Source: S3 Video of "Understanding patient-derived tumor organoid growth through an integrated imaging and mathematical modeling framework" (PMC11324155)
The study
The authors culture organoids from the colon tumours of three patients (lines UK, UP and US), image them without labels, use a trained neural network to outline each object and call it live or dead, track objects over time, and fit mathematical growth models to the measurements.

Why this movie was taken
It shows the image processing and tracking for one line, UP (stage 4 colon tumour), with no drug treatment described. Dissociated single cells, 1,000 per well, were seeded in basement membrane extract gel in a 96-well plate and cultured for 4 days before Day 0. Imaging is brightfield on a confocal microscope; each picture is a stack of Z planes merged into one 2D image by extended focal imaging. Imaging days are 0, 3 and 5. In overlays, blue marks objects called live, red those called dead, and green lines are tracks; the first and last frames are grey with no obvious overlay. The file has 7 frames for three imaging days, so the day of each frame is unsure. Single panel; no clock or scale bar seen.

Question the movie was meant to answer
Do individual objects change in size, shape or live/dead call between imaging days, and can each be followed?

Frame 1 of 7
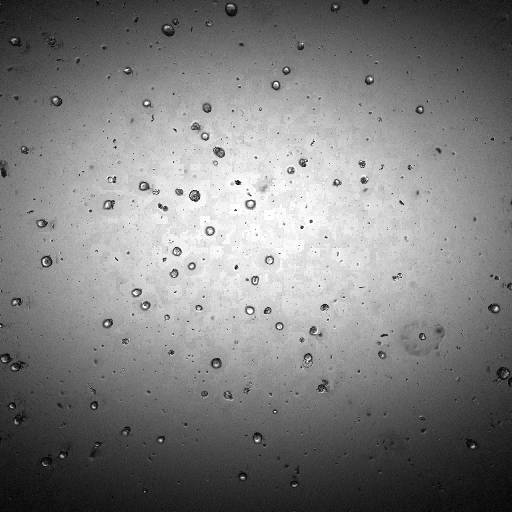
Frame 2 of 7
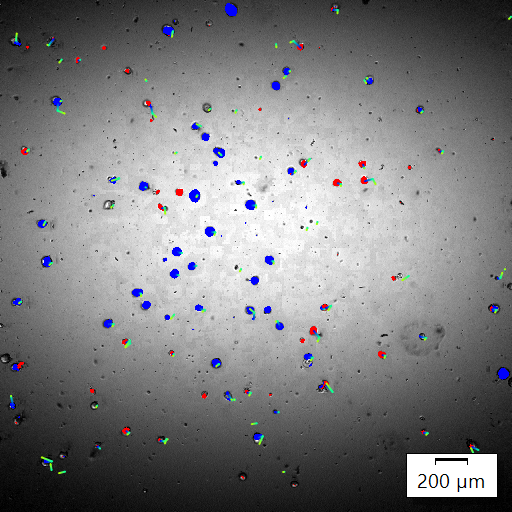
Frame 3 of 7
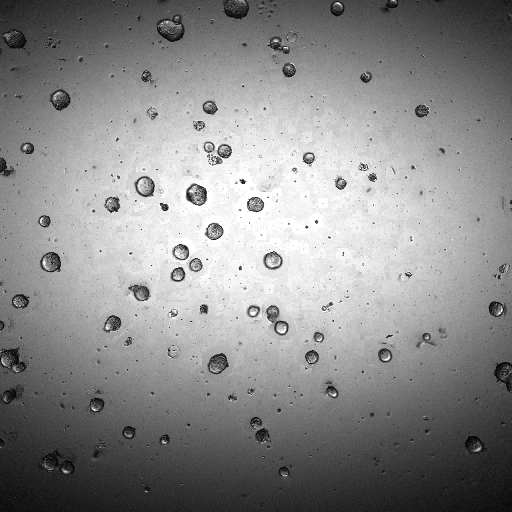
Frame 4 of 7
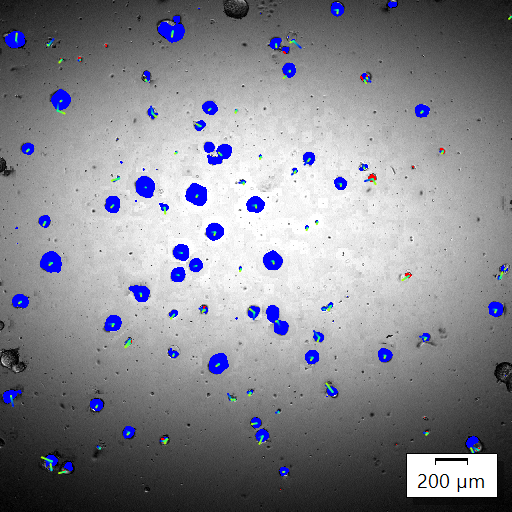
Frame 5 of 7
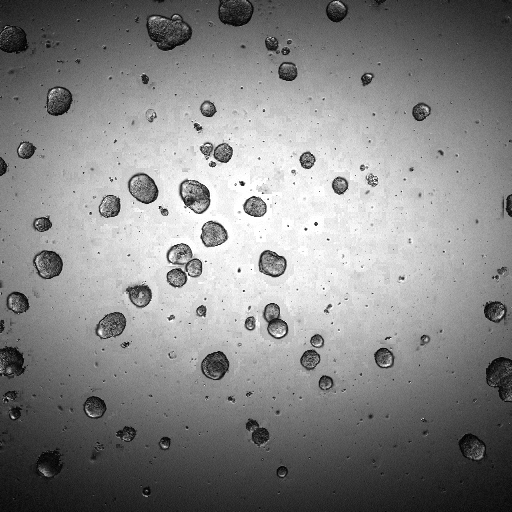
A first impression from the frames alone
A smooth colony emerges from a ragged mass called partly dead, then shifts tens of µm against the common gel shift. Frames show: in frames 1-2 this is a dark ragged body carrying both calls. In frame 3 a smooth oval body sits beside a dark granular remnant. In frames 5-7 a round, smooth colony about 90 µm wide remains and the remnant is no longer distinct. Between frames 3 and 5 its centre moves toward the remnant's former place by roughly 60-80 µm relative to neighbouring colonies (rough estimate from the close-up and scale bar), and its drawn track is one of the longest here. Inference: a surviving subclone may have grown out of a mostly dead aggregate, and then been pulled or relaxed back as the remnant broke up or local gel tension changed. It may also have engulfed or displaced the remnant. Alternatively, the colony in frame 5 is a second body formerly hidden in the remnant and the identity is mislinked.

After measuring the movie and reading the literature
Colony leaves ragged mass, then shifts against gel
In one tumour-organoid well, a ragged body called partly dead is followed by a smooth colony beside a dark scrap, and two days later the colony sits about 60 µm away, over the scrap's former place, while reliably matched specks around it stayed still; whether cells had died, and what moved the colony, was not tested.

What cannot be tested comes first. There are no Z planes, no death dye and no images between the days. So whether cells had died, and whether the colony was pulled, relaxed or swallowed the remains, is open. The account covers one body at three time points; frame 7 repeats frame 5.

What is seen agrees with the first reader. On Day 0 there is a ragged two-part cluster, about a third of it marked, half dead-coloured and half live-coloured. On Day 3 a smooth oval, about 90 by 70 µm, sits beside a small dark scrap. On Day 5 there is one round colony 85-90 µm wide and no separate scrap. With field drift removed, the colony moves 10.1 px, about 61 µm, second largest of 50 linked bodies, whose median is 1.6 px. It ends over the scrap's former place.

The gel as a whole did not carry it. A window around the colony drifts like the field, and the nearest reliable speck, about 135 µm away, stays put. Closer gel may have deformed; no usable specks lie there.

The dead call is poor evidence of death. In this movie 11 of 19 Day-0 red objects have a blue object within 10 px on Day 3, against 1.4 by chance; UK gives 5 of 8 against 0.6. US gives 3 of 16 against 1.2, not clearly above chance.

Several measurements cut against an easy reading. Large shifts are rare: 1 of 32 smooth UP colonies plus this one, and 0 of 21 in the other two lines. The colony grows only about 1.1-1.3-fold by outline, low against a median of 1.83. Specks lie where the oval's edge had been. The tracker mislinks another moving UP colony to a fragment. A two-body reading therefore keeps about 0.2. It needs roughly nine-fold growth of the scrap, while none of 58 small objects in UP and UK, and 1 of 48 in US, reached five-fold.

The most likely account, about 0.7, is one living colony that developed at the cluster and was later displaced, cause unknown.

The paper's Fig 3A appears to show this field without comment; the other opened figures pool growth data, and S1 Text reports network splitting and merging. The nearest opened paper describes about one in ten chick gut organoids moving through Matrigel. What is left as new is a single human-tumour example with a remnant, useful mainly as a caution about tracks and Day-0 live/dead calls.

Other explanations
1. Two bodies or a mislink (about 0.2): FOR: three time points only, projected Z, slow apparent growth, specks at the oval's former edge, one demonstrated mislink, where the track at (253,311) ends on a left-over fragment while the colony sits about 12 px away. AGAINST: 9-fold growth of the remnant was matched by at most 1 of 106 small objects in three movies (1 of 48 in US reached 5-fold or more), and the oval would have to vanish. A body hidden at another depth is not excluded.

2. Whole-field gel or stage shift (<0.03): came out against.

3. Gel deformation or relaxation within about 135 µm (about 0.3, overlaps with the best explanation, which leaves the cause open): untestable, as no reliable specks lie nearer.

4. Merged-focus artefact (about 0.05): block edges exist, but the outline is clean and specks stay put.

5. Engulfment of the remnant (about 0.1, overlaps): covering in projection or dispersal looks the same.

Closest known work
Nearest opened: PMC6514079, chicken embryo gut organoids in Matrigel. Same: about one in ten whole organoids moved through the gel; others rotated or fused. Differs: 10-20 µm/h, chick tissue with myofibroblasts, no dead remnant; here about 1.3 µm/h net over 48 h in human colon tumour.

PMC9645660 (opened): OrganoID states that organoids move in 3D and across focal planes, complicating tracking. Differs: no colony leaving a remnant in the passages read.

PMC12714399 (opening only): rotational and invasive collective migration with matrix deformation; possible mechanism only.

Left as new: one human tumour colony at a ragged cluster, displaced over the remnant's former place. No match found in 9 searches, which cover titles and abstracts of open papers only.

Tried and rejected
First outlines merged colonies with halos and gave false large shifts; replaced by checks. A check returned no numbers. The 80-px registration window was unstable between Days 3 and 5; 120 px and whole field agree. Automatic outlining failed in frame 5. In a check the target itself dropped out of the smooth-colony list, probably because its outline merges with the remnant and fails the smoothness cut, so it is added by hand to the UP count. Specks closer than about 22 px matched too poorly to use. Large UK values are lobed outlines; several US ones are ambiguous links. WITHDRAWN from the first version: that dead-to-live changes occur in all three movies (US is not clearly above chance), that such movement is ordinary across movies, and the growth limit of 3.1 taken from larger bodies only.

